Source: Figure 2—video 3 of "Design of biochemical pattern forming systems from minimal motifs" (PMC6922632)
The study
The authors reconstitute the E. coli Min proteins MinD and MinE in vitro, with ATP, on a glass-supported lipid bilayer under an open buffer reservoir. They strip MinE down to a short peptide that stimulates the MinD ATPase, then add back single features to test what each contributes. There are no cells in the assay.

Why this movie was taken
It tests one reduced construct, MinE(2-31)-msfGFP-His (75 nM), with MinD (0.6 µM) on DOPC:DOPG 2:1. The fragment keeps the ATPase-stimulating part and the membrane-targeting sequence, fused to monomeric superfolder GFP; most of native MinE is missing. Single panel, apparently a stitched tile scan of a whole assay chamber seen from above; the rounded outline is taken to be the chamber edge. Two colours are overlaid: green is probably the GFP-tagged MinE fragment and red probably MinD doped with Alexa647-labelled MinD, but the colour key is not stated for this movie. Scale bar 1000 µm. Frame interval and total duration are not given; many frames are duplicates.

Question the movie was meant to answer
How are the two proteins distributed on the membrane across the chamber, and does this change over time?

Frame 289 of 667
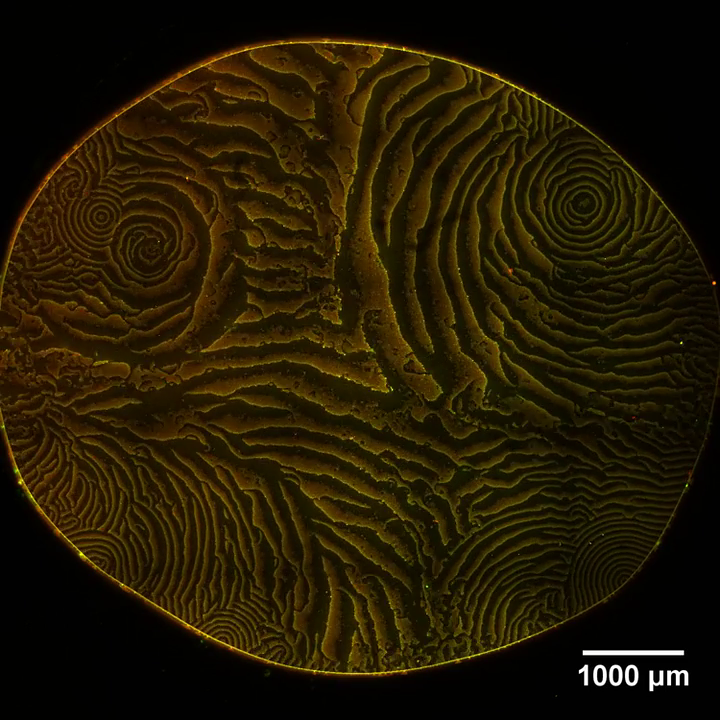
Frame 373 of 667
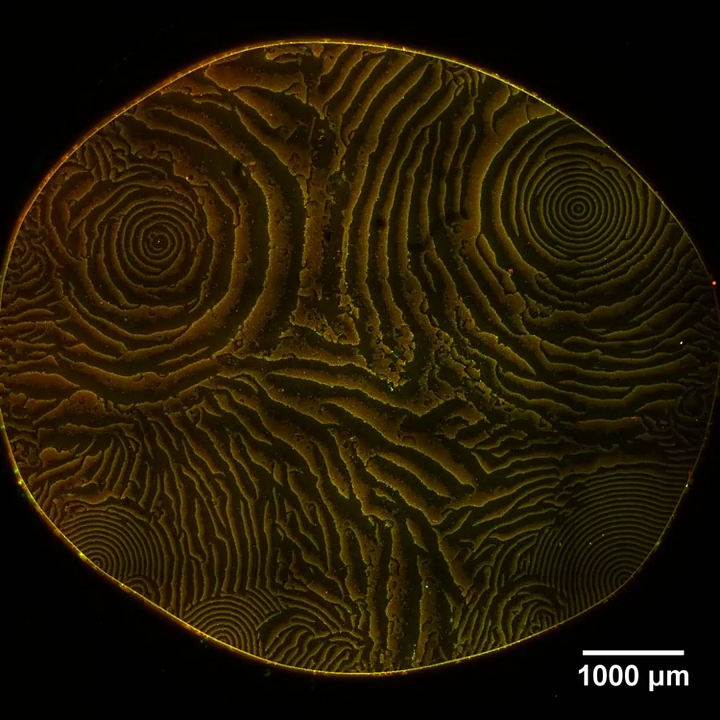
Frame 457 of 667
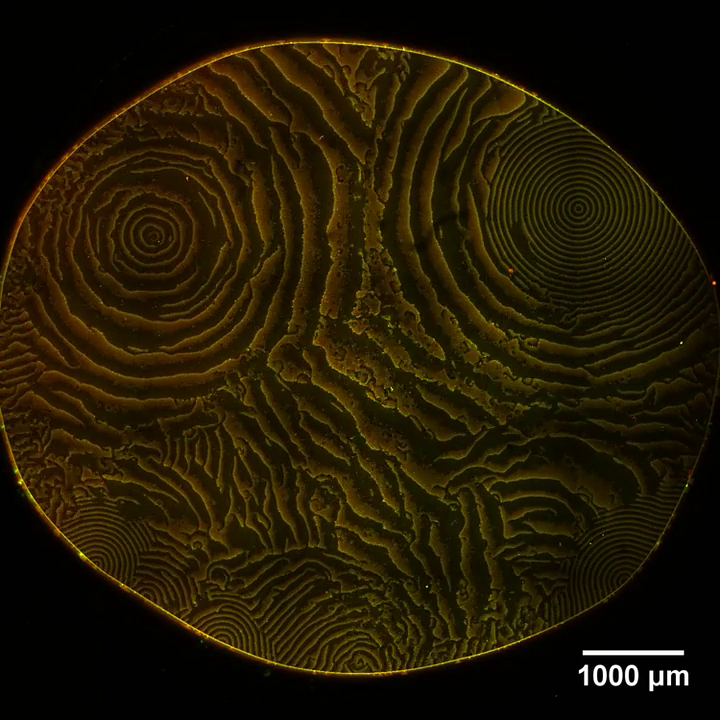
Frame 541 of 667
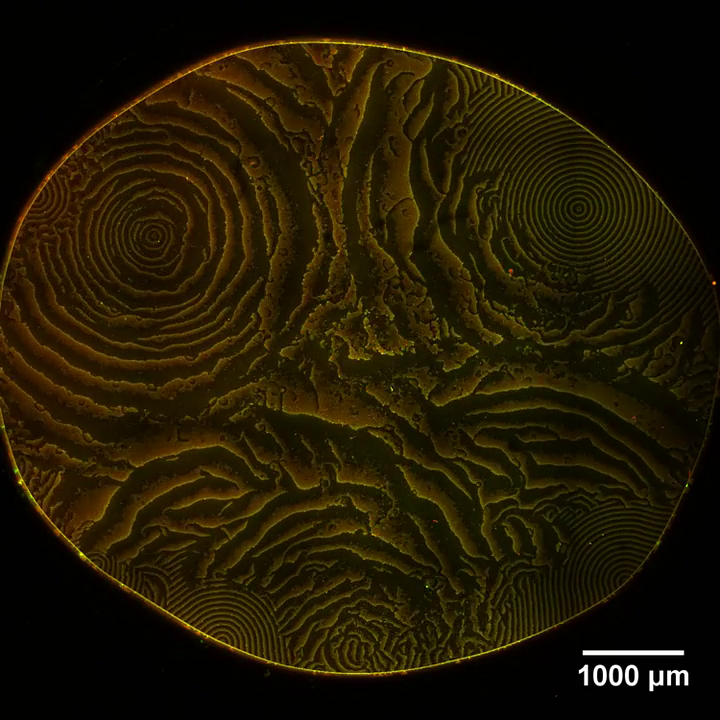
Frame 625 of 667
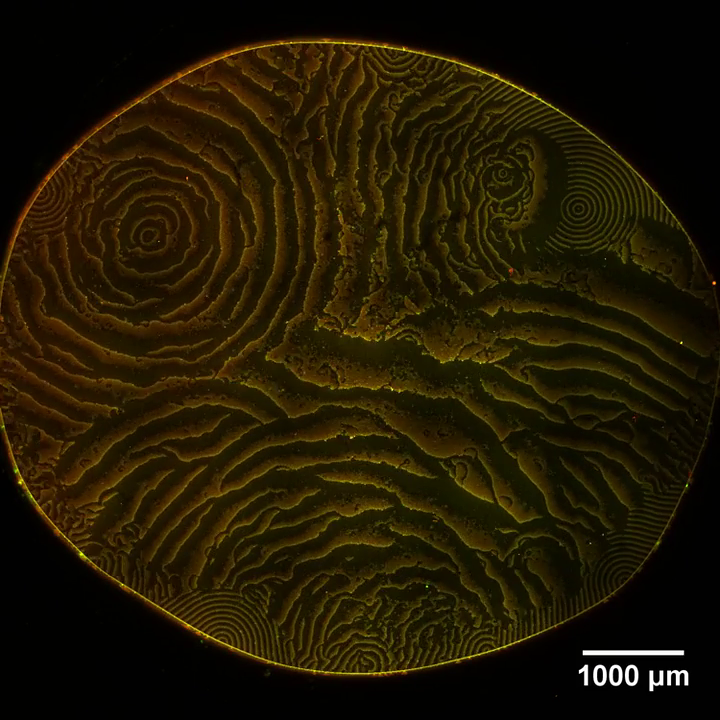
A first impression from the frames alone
Two wave regimes coexist in one chamber, and separate fine sources converge on the same spacing. Seen: several sources that arise at different places and times settle at about 60 µm spacing, while trains of 150 to several hundred µm occupy neighbouring membrane. Borders between regimes are often abrupt, and each regime replaces the other at different times. Established: wave speed and spacing normally vary together with period, so slower fine waves alone are not surprising. Inference: the shared spacing and abrupt borders suggest two preferred states of the same reaction, or a minimum recovery distance, rather than a smooth continuum. A minimal MinE peptide supporting multistable patterns would be worth reporting.

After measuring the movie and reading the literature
Fine, fast Min waves coexist with broad ones
In one dish of two purified bacterial proteins, four of six wave sources followed settled at nearly the same tight spacing (about 52-60 µm) beside much broader waves that later displaced most of three of them; the paper's caption already says such patterns coexist and convert, and whether they are two separate states is untested.

Whether these are two states of one reaction cannot be settled here: that needs a repeat, a two-way concentration sweep and bulk concentrations, none of which exists for this movie. What can be checked is the pattern itself, and the first reader saw it correctly.

Of six wave sources followed, four (upper right, lower right, lower left, lower centre) settle at 52-60 µm and a period of about 2.6-2.9 decoded frames. The other two, upper left and bottom centre, stay longer or wander. Broad waves fill the rest of the membrane.

Early on, area falls steadily with frequency. Later a second peak appears beyond a trough, and a synthetic continuum does not produce one. But that peak is mainly the upper-right disc: without it only a twofold rise remains. The evidence for two populations is therefore a few sources, not the whole chamber. The upper-right border is abrupt in some directions and graded in others.

All waves, fine or coarse, lie on one speed-period curve, from 20.5 to about 30 µm per frame. Fine waves are its lower end. Fine patches also hug the edge: 90% of their area is within 1 mm of it, against 47% of the chamber. A shared shortest period plus favourable edge conditions is the simplest account, though that cause is inferred.

One feature resists it. Usually the fastest source takes over. Here slower waves eventually displaced most of three of the four discs. At the upper right, the disc's period was still shortening slightly, from 2.98 to 2.86 frames, when a front at about 32 µm per frame erased it, leaving a dark gap before the next broad wave. Lower right and lower left retreated at 14.1 and 11.5 µm per frame, and lower centre largely survived, so the fast overrun is one of four. Two stable states could do this; so could local depletion of protein from the buffer. The membrane colour ratio changes too little to decide.

The source paper states the main observation in this video's title, and an author-response image shows it. It does not measure spacing, the curve or which mode wins. Coexisting and multistable wild-type Min patterns and sharp borders are published, as is a lower wavelength limit tied to MinE's membrane anchor. Two movies at other conditions show no fine mode.

The finding is real, mostly stated already, and its two-state reading is possible but unproven.

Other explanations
1. Two locally stable states of the same reaction (about 20%). FOR: late trough; in the upper-right disc (1 of 4) the period never moved toward the slow mode before a fast front abolished it; the same membrane carries both modes at different times. AGAINST: one shared speed-period curve; 2 of 6 sources at intermediate or wandering periods; the second peak shrinks to a twofold rise without one disc; no fast front at lower right or lower left. The hysteresis test cannot be run here.

2. Imposed local conditions alone, each patch allowing one pattern (about 18%). FOR: edge bias; membrane green/red ratio in fine areas 1.01-1.02 against 0.995 relative to each pixel's own average; upper-right core 0.77 to 0.915 then 0.82 after overrun, centre control 0.72 to 0.775; slow 4% period drift. AGAINST: an abrupt front ended the upper-right disc. The ratio may follow wave shape, and red falls about 11% chamber-wide, so it does not measure bulk concentration.

3. Imaging or analysis artefact (<2%). Individual rings are visible and the synthetic control is clean; file duplication affects only the time unit.

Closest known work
PMC6922632 (opened), nearest: same movie; reports coexistence and interconversion without numbers. Left as new: the four-source spacing, the single speed-period curve and the upper-right overrun, all from one chamber.
PMC8175580 (opened): wild-type Min in chambers of set height; multistability, simulated hysteresis, and coexisting pattern types transitioning in space. Differs: full-length MinE, different pattern types, no multistability at the largest height (57 µm).
PMC9388104 (opened): wild-type Min in a wedge; transient patterns coexist with a sharp boundary, explained by bulk height. Differs: imposed gradient, full-length MinE.
PMC5473585 (opened): the membrane-targeting sequence sets a lower limit of the concentration-dependent wavelength (about 30 µm wild type, about 10 µm without it). Differs: across concentrations, not within one chamber.
PMC9883515 (opened): multistability and hysteresis of propagation direction under flow. Differs: external flow.

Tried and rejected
'Single-peaked distribution' refuter: fails late, holds early; the late second peak is largely one disc. 'One smooth speed-period curve' refuter: met; 'set by distance from source' is not. Upcrossing counts were too coarsely quantised for the two-peak test. Some gaps in the first wavelength histogram are bin effects. My earlier wording that the upper-right period was unchanged is corrected: it shortened by 4%, with the rim slightly slower than the core while expanding. 'Slow front always outruns fine waves' rejected: 1 of 4 discs. Gaps after the last fine crest are short (<=5 frames) in 21% of upper-right pixels but 39% at lower right, 57% at lower left and 61% at lower centre, so the dark gap is not general. Period before onset in a check is biased by its <=4-frame criterion. Colour ratio as a supply readout: too weak. No significance test: windows are correlated and the effective sample is about four sources in one chamber.

